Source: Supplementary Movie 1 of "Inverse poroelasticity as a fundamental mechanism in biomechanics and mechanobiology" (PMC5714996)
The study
The authors stretch thin collagen-rich membranes (human amnion, bovine liver capsule, porcine pericardium) kept wet in saline, image them in a multiphoton microscope while loaded, and combine this with models of the fibre network and tissue fluid to study how such tissues deform.

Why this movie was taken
It is part of the tests on tissue with a defect. A piece of human amnion (free dimensions 10 mm x 40 mm) with a 10 mm lateral cut is held between two clamps that are moved apart in 0.5 mm steps (0.1 mm/s) to 6 mm elongation. The view is the tissue close to the defect. Green is the second harmonic generation signal of collagen; blue is fluorescence of stained cell nuclei (Hoechst or DAPI), including those of the epithelial cells. Single panel, 13 frames, which fits one frame per step from 0 to 6 mm. Loading steps are separated by pauses for imaging; exact times are not given. No scale bar or clock is printed; whether frames are projections or single planes is not stated.

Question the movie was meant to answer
How do the collagen signal, the nuclei and the defect edge behave near a cut as the membrane is stretched?

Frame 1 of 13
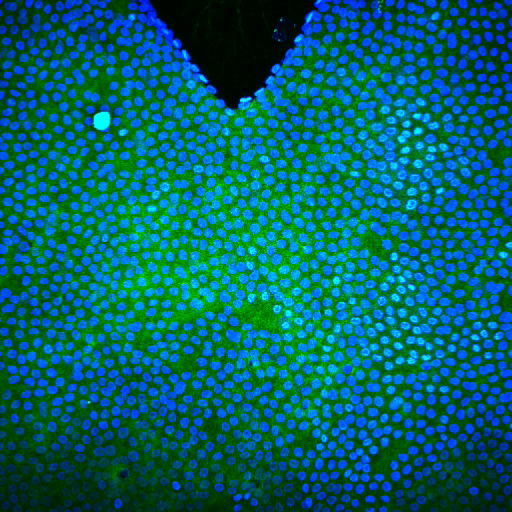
The amnion, the load-bearing inner layer of the fetal membranes, is lying close to its reference state, with little sign of strain concentrated at the cut. Its epithelium is a single sheet on a basement membrane, and nuclei mark its cells. Beneath lies a collagen network, fibroblasts and much bound water. In other work on soft collagenous tissues, fibres align toward the load, and the network contracts sideways strongly and expels water (PMC6377632). Pulling the clamps apart will test whether a cut concentrates that response at its tip or whether the network spreads and blunts it.

Here the epithelium looks continuous apart from a few small nucleus-free patches. Nuclei are round to slightly oval and fairly evenly spaced, with only a faint bias along the pull just ahead of the tip and on one flank. The notch already gapes as a V of just under 80°, so the tissue may carry slight pretension or have recoiled when cut. Nuclei along its margin are thin and lie parallel to it, probably because the sheet curls over there and they are seen edge-on. Collagen second harmonic is diffuse, with no resolved fibre bundles. It is patchily stronger ahead of the tip, but uneven height of the membrane could explain this, so it is not yet evidence of alignment.

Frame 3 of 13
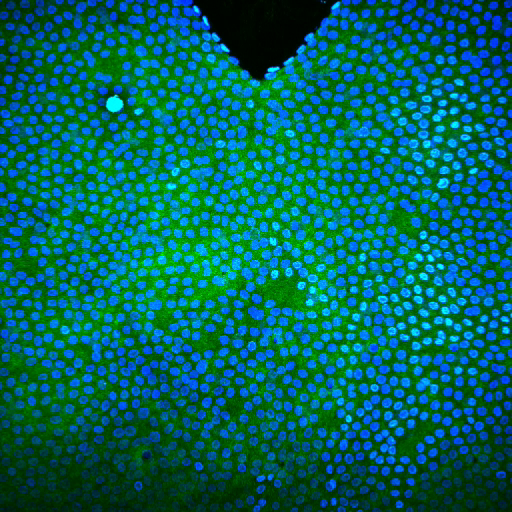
The membrane has begun to stretch, most strongly around the cut, but the cut is not growing. Nuclei on the flanks and just below the tip have moved roughly 6–7% apart along the pull, those at mid-depth 3–4%, and those far ahead about 2.5%. If the free length along the pull is 10 mm, as in a related test on bovine liver capsule (PMC6377632), two 0.5 mm steps are nominally 10%. The local tissue then lags the clamps, probably because initial slack is still being taken up. The notch opens by only a few degrees while the same marginal nuclei still border its tip, so the network there is yielding without tearing.

The tissue does not contract across the load. It widens slightly instead, by about 2% between the tip and tissue far ahead, perhaps as an uneven sheet is pulled flat. All the cells also shift by about two cell spacings, both toward the open side and along the pull. Repositioning of the field and swinging of the intact ligament into line would both do that.

The epithelium stays continuous and is carried passively, its nuclei still mostly rounded. Collagen second harmonic remains diffuse and hardly stronger near the tip, so fibre straightening or rotation is plausible but not resolved.

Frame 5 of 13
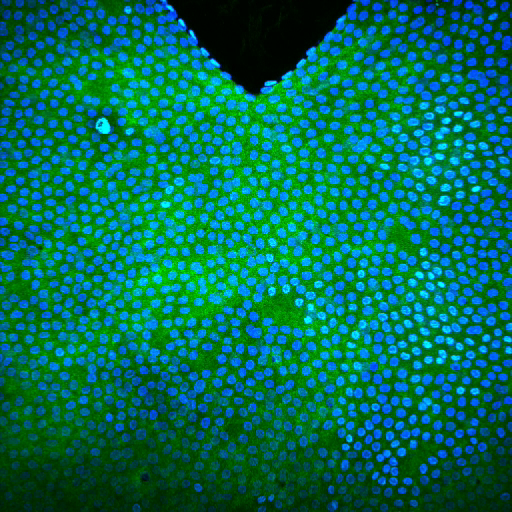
The tissue around the cut keeps taking more of the stretch than the tissue ahead of it, and the notch is opening, not advancing. Nuclei flanking the notch and just below the tip moved about 4% farther apart along the pull, against roughly 2% at mid-depth and far ahead. The notch walls swing open to about a right angle while the same marginal nuclei still border the tip, so the network is shedding the concentration by deforming without rupture.

The first contraction across the load appears on the flanks, where cells close up by about 2% in that direction. Ahead of the tip there is none yet: spacing between the tip and tissue far ahead still grew by 1–2%.

Collagen second harmonic strengthens by about a fifth beneath the tip and along the margins but hardly changes deeper in, and faint streaks begin to run parallel to both notch walls. Fibres gathering or rotating toward the load would do this just where the stretch is greatest. Nuclear stain in the deeper tissue dims over the same steps, so the height of the membrane in focus is also changing.

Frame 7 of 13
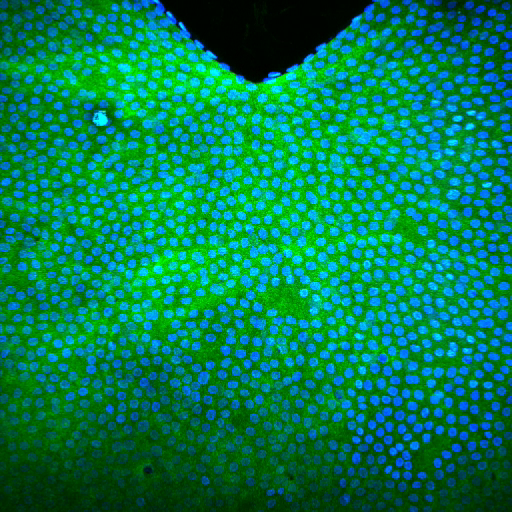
The tissue ahead of the cut now shares the stretch fully, while the flanks of the notch start to narrow across the load. Along the pull, landmarks just below the tip and at mid-depth separated by about 3%, and those far ahead by nearly 4%, about twice their previous step. The contrast between tip and far tissue has therefore gone for this interval, as expected if straightened fibres near the notch stiffen and pass load inward. The walls open past a right angle and the tip begins to round, with the same marginal nuclei still at its base.

On both flanks, cells crowd together across the load by about 5–8%, which cancels their stretch, so the flanks no longer gain area. Straight ahead of the tip the depth to far tissue barely changes. Contraction thus begins beside the cut, where the freed margins can move inward.

Collagen second harmonic rises by about a fifth beneath the tip and on the flanks and by a tenth or more deeper in, with streaks fanning along the walls. Fibre recruitment and packing would fit, but bright nuclear rims on one flank also fade, so height in focus is probably changing too.

Nuclei lengthen along the load on both flanks, most clearly on one, so the epithelium is being strained with its matrix.

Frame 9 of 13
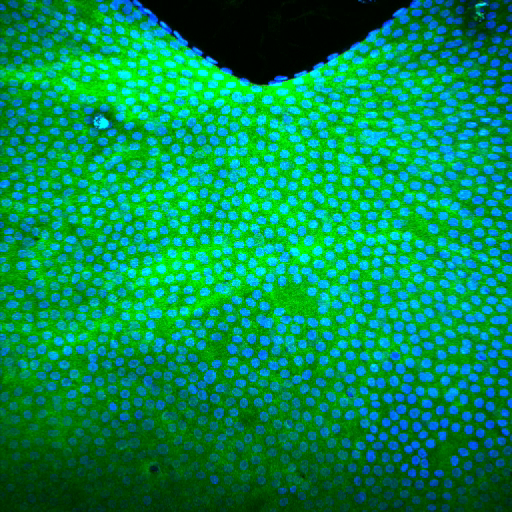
The network beside the notch is packing together across the load faster than it stretches along it, and it still sheds the concentration without tearing. On both flanks, cells closed up by roughly 8–12% across the load, and in-plane area there fell by 5–7%. Just below the tip the closing is about 4%. The tip-to-far distance, which had not shortened before, falls about 1%. Fibres rotating toward the load and squeezing out fluid would do this, although fluid is not visible here.

Along the pull, landmarks just below the tip separated by about 3% and those far ahead by nearly 4%. Marginal nuclei spread nearer 10% in that direction, but mostly because the notch walls swing open: along the margin itself they separated by only 3–4%. The rim is therefore no longer stretching much more than the tissue behind it. The notch becomes a shallower, rounded bowl with the same nuclei at its base.

Collagen second harmonic brightens most along the margin and beneath the tip, where the tissue compacts, which strengthens the packing explanation. Bright nuclear rims on one flank fade into ordinary ones, so flattening into focus may still contribute. Flank nuclei look more flattened along the load, while deeper nuclei stay rounder and the epithelium remains continuous.

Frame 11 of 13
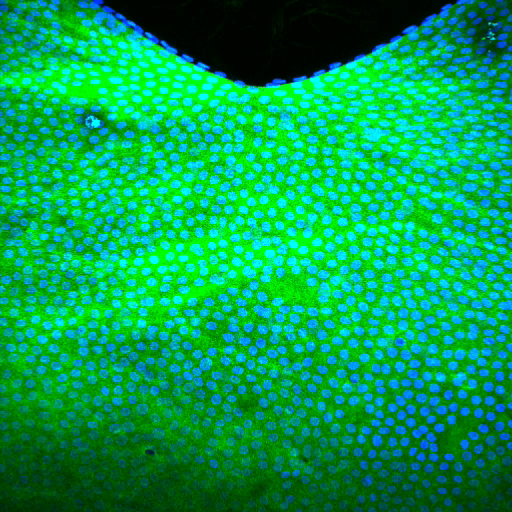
Averaged over the field, the membrane is now contracting across the load about as much as it stretches along it, but unevenly. Landmarks spread about 4–5% along the pull, while the tip-to-far distance drops about 4–5%, faster in the second step, after only 1% last interval. Contraction is about 13–18% on the flanks and 9% just below the tip, and fades to 3% far ahead. In-plane area therefore falls by a tenth or more on the flanks and 5% below the tip, but still rises slightly far ahead. This supports fibres rotating toward the load and packing together near the cut, probably losing water, although thickness would be needed to prove volume loss.

Along the margin itself the same nuclei separated by only about 3%, no more than the tissue beneath, so the rim no longer concentrates the stretch. The walls flatten into a wider, shallower bowl with the same nuclei at its base, so the tip keeps blunting without tearing.

Collagen second harmonic brightens throughout and is strongest in a streaked band along the margin. Much of that band reaches the display limit, so its rise cannot be compared fairly with deeper tissue.

The epithelium deforms with its matrix: nuclei just beneath the margin and on the flanks are more elongated along the pull, deeper ones stay rounder, and no gap opens between cells near the tip.

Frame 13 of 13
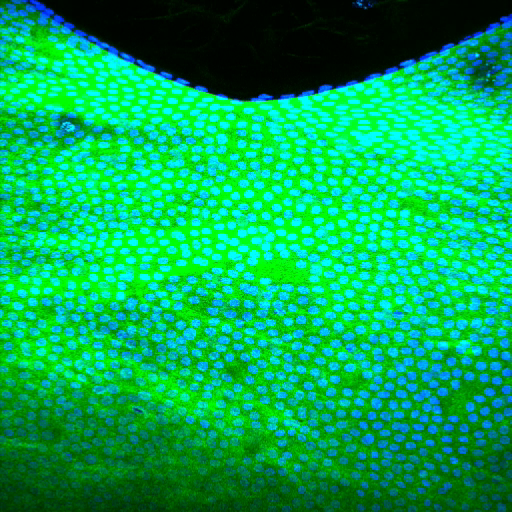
The amnion now contracts across the load about two to three times as much as it stretches along it, and the contraction has spread into the whole field. Landmarks spread about 6% along the pull below the tip and far ahead, while the tip-to-far distance shrinks about 15%, mostly in the last step. The response is still graded from the cut: contraction is 20–30% on the flanks, 22% just below the tip and 11% far ahead. In-plane area falls by roughly a tenth overall, by a sixth to a quarter beside and beneath the notch, and by 5% far ahead. Unless the membrane thickens or tilts and wrinkles out of plane, that means volume loss, most likely water squeezed from a collagen network whose fibres rotate toward the load and, by inference, buckle across it.

Collagen second harmonic rises broadly, with its near-margin band now mostly at the display limit. New load-leaning streaks appear in deeper tissue and small round pores there narrow to slits, consistent with alignment and packing, although folds could add brightness.

The epithelium follows its matrix: rows of nuclei crowd together, those on one flank become thin and load-aligned, and deeper nuclei lengthen along the load too. The bowl widens again, with marginal nuclei still lining its base. The cut ends this test blunted, with no visible tear or advance.

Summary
The amnion carries load in a collagen network covered by a passively carried epithelium, and it protects a cut by deforming around it. Times are unknown, so elongations assume one 0.5 mm step per frame. From 0 to 2 mm (frames 1–5), stretch concentrated around the cut, which gaped without advancing. By 3 mm (frame 7), tissue ahead stretched as much as tissue near the tip, and the flanks began contracting across the load. From 3 to 5 mm (frames 7–11), contraction deepened, strongest beside and beneath the notch, which became a shallow bowl. By 6 mm (frame 13), it had spread to the whole field, still strongest near the cut. Across the movie, tissue stretched about 30% along the pull just below the tip and 23–25% deeper in, while tip-to-far depth fell about 15%. The nominal figure is 60% if the free length is 10 mm, as in a related test (PMC6377632), so slack or slip probably took up some of it. In other work, such contraction comes with fibres aligning while water leaves (PMC6377632). Streaks that sharpen along the margin fit this, but single fibres and fluid are not resolved.

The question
The movie answers this partly. The edge is clear: the V of just under 80° in frame 1 passes a right angle by frame 7 and is a bowl of nearly 140° by frame 13. The same marginal nuclei line its base, with no visible tear. The nuclei are also clear: they follow the tissue, spreading along the pull and crowding across it, and many on the flanks become thin and load-aligned (frames 11–13). The collagen signal rises first beneath the tip and along the margin (frame 5), then everywhere, as streaks sharpen. The authors read the rise at the cut as densification. Deeper in, it doubles although in-plane area there ends about 14% larger, so in-plane packing alone cannot explain it. Alignment, thinning, tilt or focus must contribute. The band near the margin reaches the display limit by frames 11–13. Water loss stays inferred, and the limit of tear resistance is untested.

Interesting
1. Area loss is local. By frame 13 in-plane area is about 12% below its start just under the tip and 25–35% below on the flanks, yet about 14% above it far ahead. Depth across the load first rises about 5% (frame 7), then falls about 20% from there. Early uncurling could explain the rise, and tilted flanks could exaggerate the loss. I am sure of the pattern but unsure of the cause. Stacks with thickness at every step would test it.

2. Nuclear elongation follows local strain. By frame 13 the matrix has changed shape most on one flank, less on the other and below the tip, and least at mid-depth, and nuclear elongation ranks the same way. This fits nuclei deforming with their sheet, but tilt would foreshorten both. I am moderately sure. Tracking nuclear volume in stacks would separate these.

3. Small nucleus-free patches, one below the tip, persist and deform without opening. They could be sites of cell loss, large cells or nuclei out of focus. The patches are clear, their identity is not. Membrane and junction staining would tell, and loading to rupture would show whether they are weak points.

